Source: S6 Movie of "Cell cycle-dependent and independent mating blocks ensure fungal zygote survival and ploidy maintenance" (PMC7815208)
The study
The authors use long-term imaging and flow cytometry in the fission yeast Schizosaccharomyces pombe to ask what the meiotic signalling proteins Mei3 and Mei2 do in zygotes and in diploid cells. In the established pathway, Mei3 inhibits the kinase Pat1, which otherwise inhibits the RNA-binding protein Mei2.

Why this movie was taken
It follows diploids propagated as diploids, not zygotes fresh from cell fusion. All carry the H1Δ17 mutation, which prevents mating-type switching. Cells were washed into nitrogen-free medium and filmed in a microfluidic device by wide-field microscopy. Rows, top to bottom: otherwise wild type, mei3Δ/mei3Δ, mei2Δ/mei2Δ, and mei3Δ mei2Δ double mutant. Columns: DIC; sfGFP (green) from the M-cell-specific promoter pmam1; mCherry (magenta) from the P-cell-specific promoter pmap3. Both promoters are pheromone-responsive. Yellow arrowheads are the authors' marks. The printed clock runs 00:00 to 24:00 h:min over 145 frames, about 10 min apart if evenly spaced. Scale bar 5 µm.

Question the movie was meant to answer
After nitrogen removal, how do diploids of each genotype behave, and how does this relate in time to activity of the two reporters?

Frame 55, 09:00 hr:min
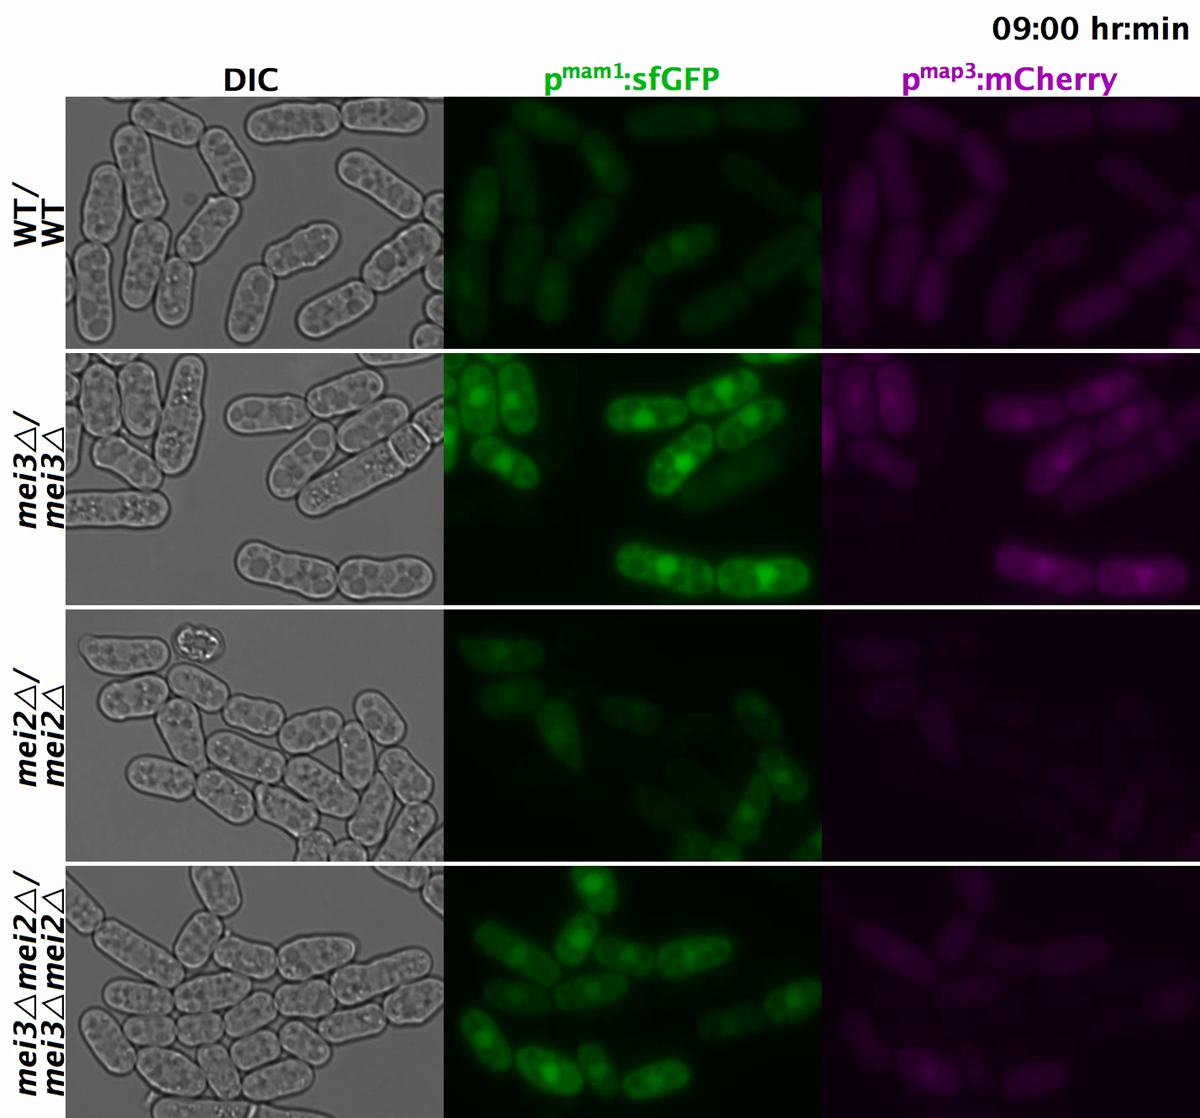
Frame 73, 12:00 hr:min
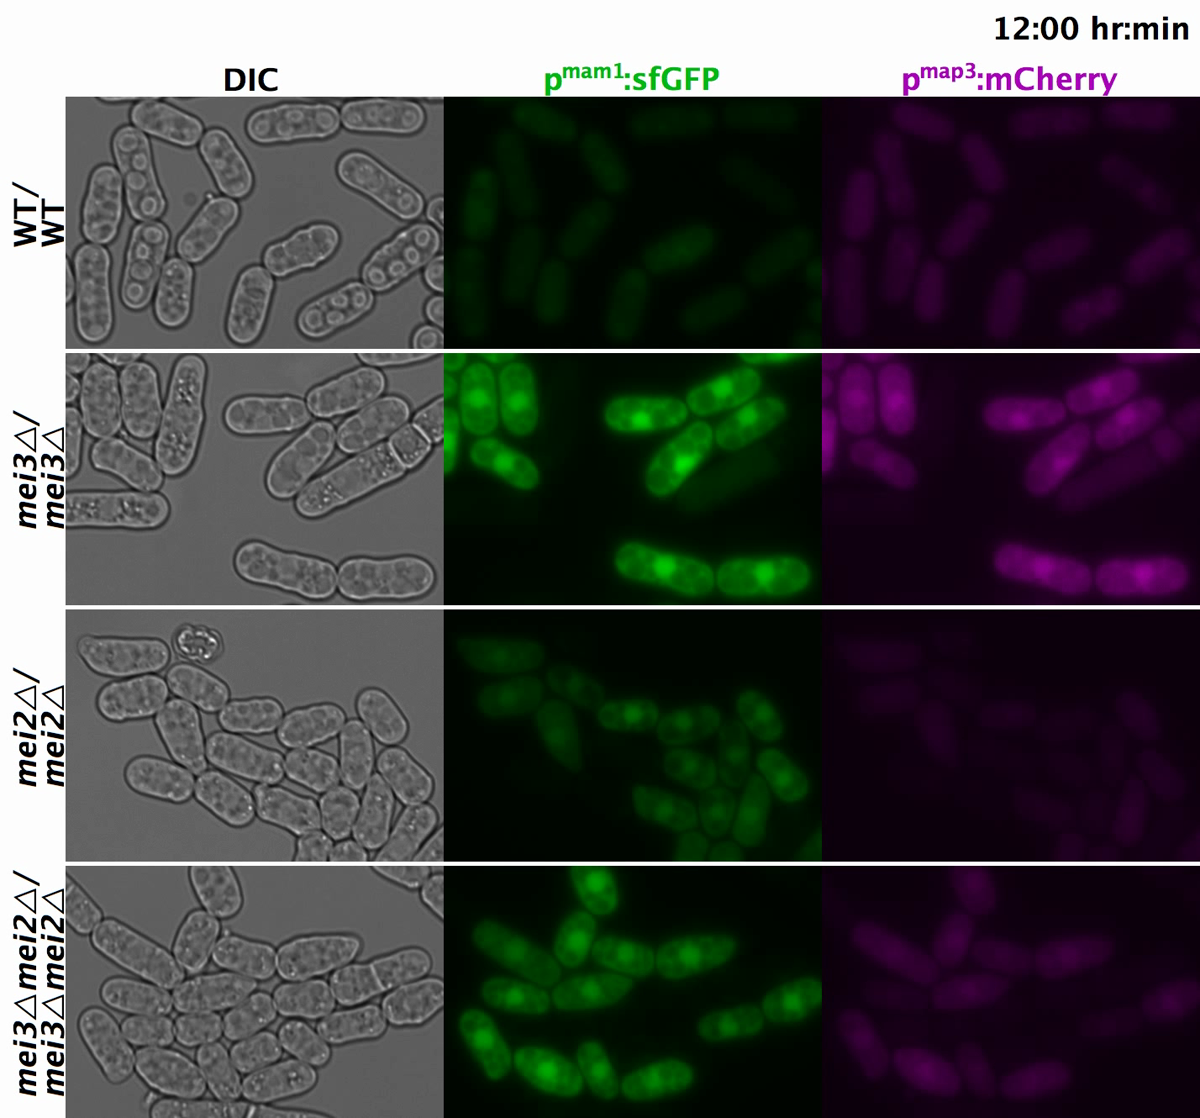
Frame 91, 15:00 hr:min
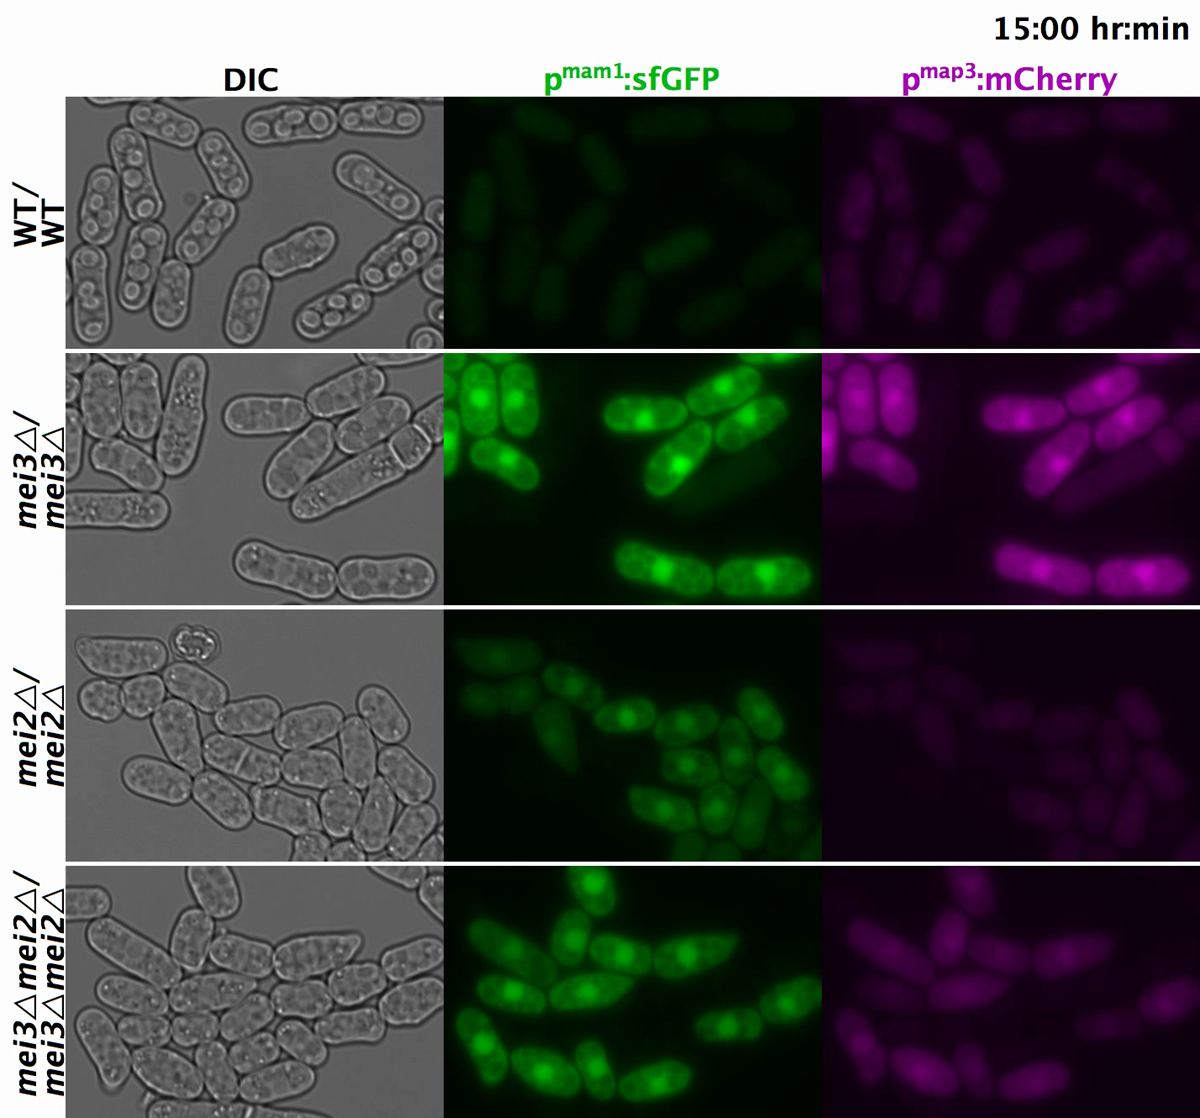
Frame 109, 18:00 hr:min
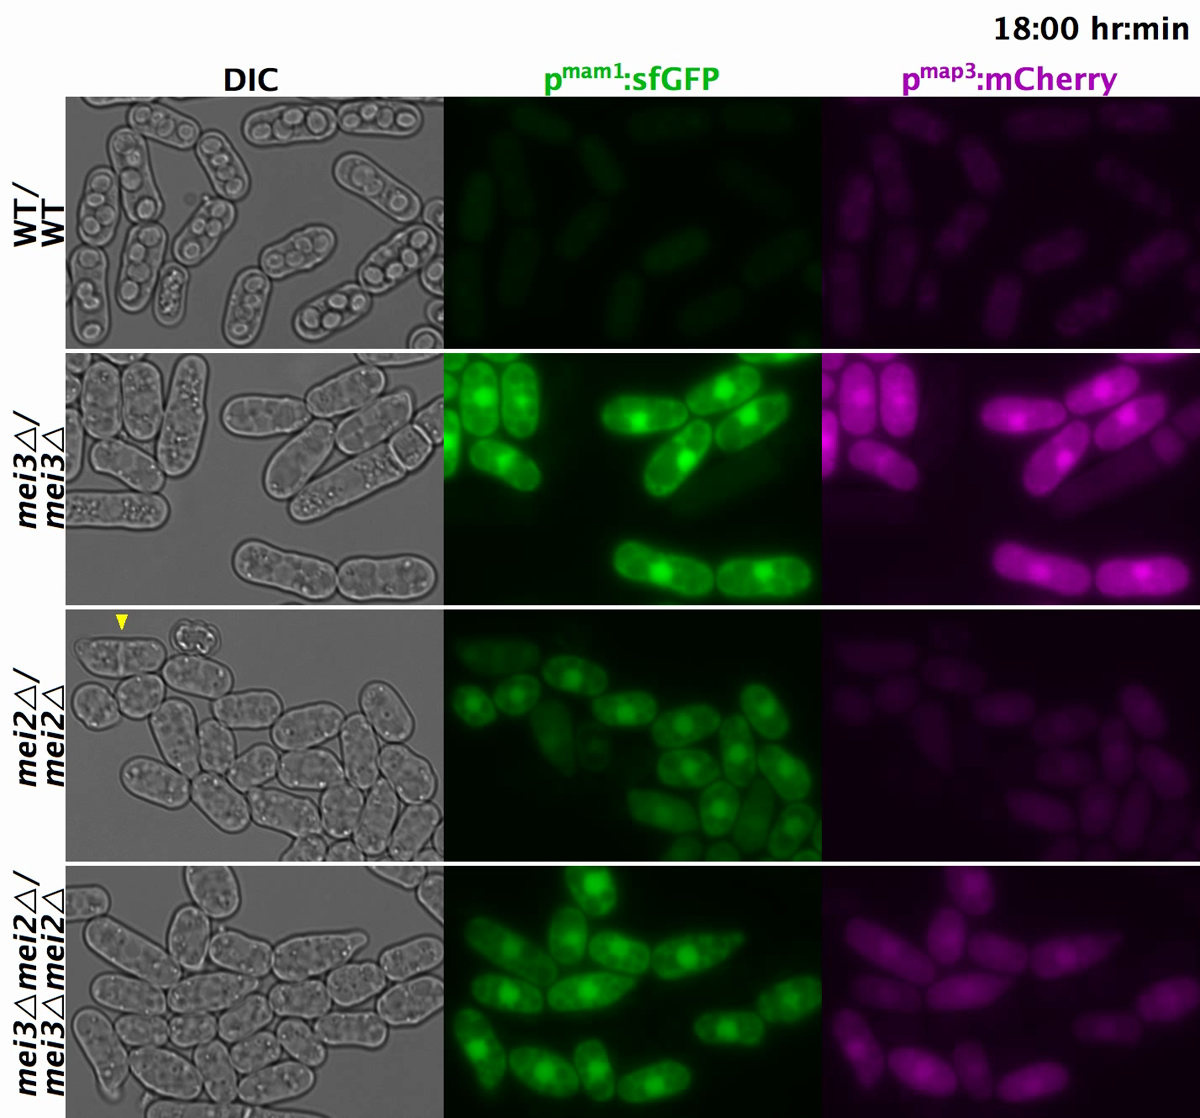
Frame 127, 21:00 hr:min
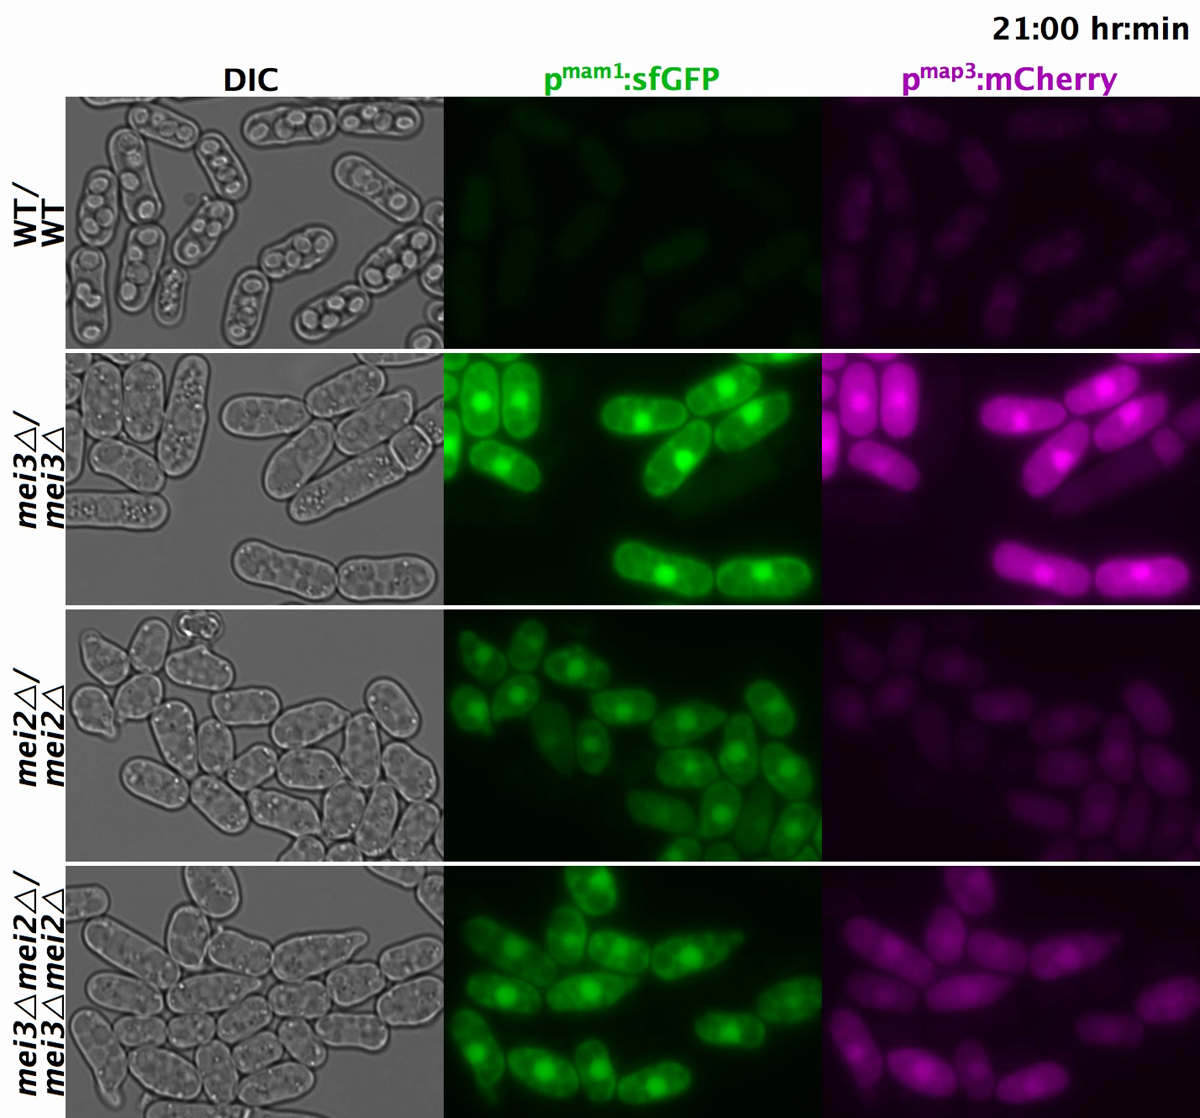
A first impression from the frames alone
A diploid that has already polarised for mating returns to division, then its daughters resume the mating programme. Frames: the cell tapers by about 06:30, holds flat sfGFP for about ten hours, builds a septum by 17:40, separates by about 19:00, and its daughters nearly double in sfGFP by 21:00, one inheriting the old tapered tip. Inference: mating polarisation and proliferation are reversible, alternating states here. The authors' arrow marks the division; the long low plateau and the rebound in both daughters are less obvious and suggest division resets competence for pheromone-responsive transcription.

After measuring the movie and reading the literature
Starved yeast mating reporter restarts after cell division
In starved diploid yeast lacking Mei2, two cells that had stopped accumulating a mating reporter divided, and all four daughters began accumulating it again within about an hour, while two similar undivided cells did not.

The mechanism is untested in this movie: it carries no replication, CDK or Ste11 marker. What can be tested is whether the mating reporter restarts after division, and it does in two of two plateau cells with enough follow-up, four of four daughters.

Without Mei2, a starved diploid cannot enter meiosis, and the paper reports that about one in ten divides after activating both mating reporters. The arrowed cell A tapers at a pole facing open medium. Its sfGFP reaches about 43 units and stays level for about nine hours, while its area also stops increasing. Its septum is visible by 18:00, slightly later than the first reader's 17:40, and the daughters part at 18:50. Both then climb at 16-20 units/h. In a fixed polygon needing no segmentation, the lineage total is 107 at 16:50, 99 at the septum and 217 by 21:00, so the rise is new protein and not shrinkage.

Cell B, next to it, divides about four hours earlier; its total goes from 95 to 216 and both daughters grow new projections. Two undivided plateau cells, C and H, stay at 91-97 and 95-99. That excludes a rise driven by the clock or by light.

Several results limit the claim. A third dividing cell, I, shows a dip and only a late upturn, ending near its mother's level. When a reporter-negative cell divided, only one daughter turned on. B and H did not plateau cleanly at first. A's mCherry kept creeping up, and after division B's daughters gain mCherry no faster than undivided expressing neighbours. One undivided neighbour, K, gained sfGFP nearly as fast as one of B's daughters. In zygotes of S2 the P-cell reporter showed no clear step. Other genotypes also level off without dividing, so a plateau alone does not prove G2.

The likely cause is known cell-cycle gating. mei2Δ diploids, unlike mei3Δ, replicate their DNA; mei2Δ zygotes never shmoo after S phase; CDK inhibits Ste11 outside G1. On that view the plateau is G2 and division restores G1. A phase-independent reset of pheromone adaptation would look the same and is not excluded.

The division after projection is in Fig 4C and 4F; the restart in daughters is not mentioned in the text and figures I read. The nearest other paper opened, PMC5760542, already models Ste11 as restricted to low-Cdk1 G1. What remains is a two-lineage example of a known rule.

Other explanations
1. Clock- or field-wide rise (focus, light, pheromone build-up): about 3%. A and B restart about 4 h apart and the C and H totals are flat.
2. Concentration artefact from smaller daughters: about 3%. Total sfGFP in fixed polygons more than doubles in both lineages.
3. Neighbour compression: rejected for A's taper, which faces open medium; not excluded for C, whose narrow end abuts other cells.
4. Pheromone adaptation erased by division, independent of cell-cycle phase: about 12%. It predicts the same traces; needs a phase marker or CDK manipulation, not available here.
5. New contacts or pheromone exposure after separation: about 5%. All 4 daughters of A and B respond despite different contacts, but J2 does not, so local factors may matter.

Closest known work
PMC7815208 (source; opened): the same diploids dividing after mating-reporter activation and projection, and the rule that zygotes do not shmoo after S phase. Different: daughters are not followed with the reporters.
PMC5760542 (opened in passages): model and summary in which Cdk1 phosphorylation inhibits Ste11, Ste11 is periodic and high when Cdk1 is low, and only G1 cells differentiate. Same gating; simulated and not in mei2Δ diploid lineages.
PMC3701009 (search result only): Cpc2/RACK1 and pheromone-induced arrest; different question.
The primary Ste11-CDK papers (source refs 15, 16) were not readable here; their content is taken from checks.
Left as new: the single-lineage stop and restart of the reporter across division in these diploids, n = 2.

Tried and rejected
Whole-cell watershed leaked for crowded cells; replaced by tracked discs and then fixed polygons. Lineage I was first read as a third repeat from a 7-frame slope; its total and its early dip do not support that, so it is withdrawn. Lower nuclear contrast in plateau cells (97th percentile/median near 1.2 against about 1.4 in A's and B's daughters) fits halted synthesis but depends on focus, so not used. S2 zygote mCherry gave no clear step. Coarse regions of merged cells show the mei3Δ and double-mutant rows rising then levelling, wild type falling; levelling without division there means a plateau alone is not diagnostic of G2. Late disc slopes for C, E, F and L (f138-145) are disturbed by movement or septation and not used.

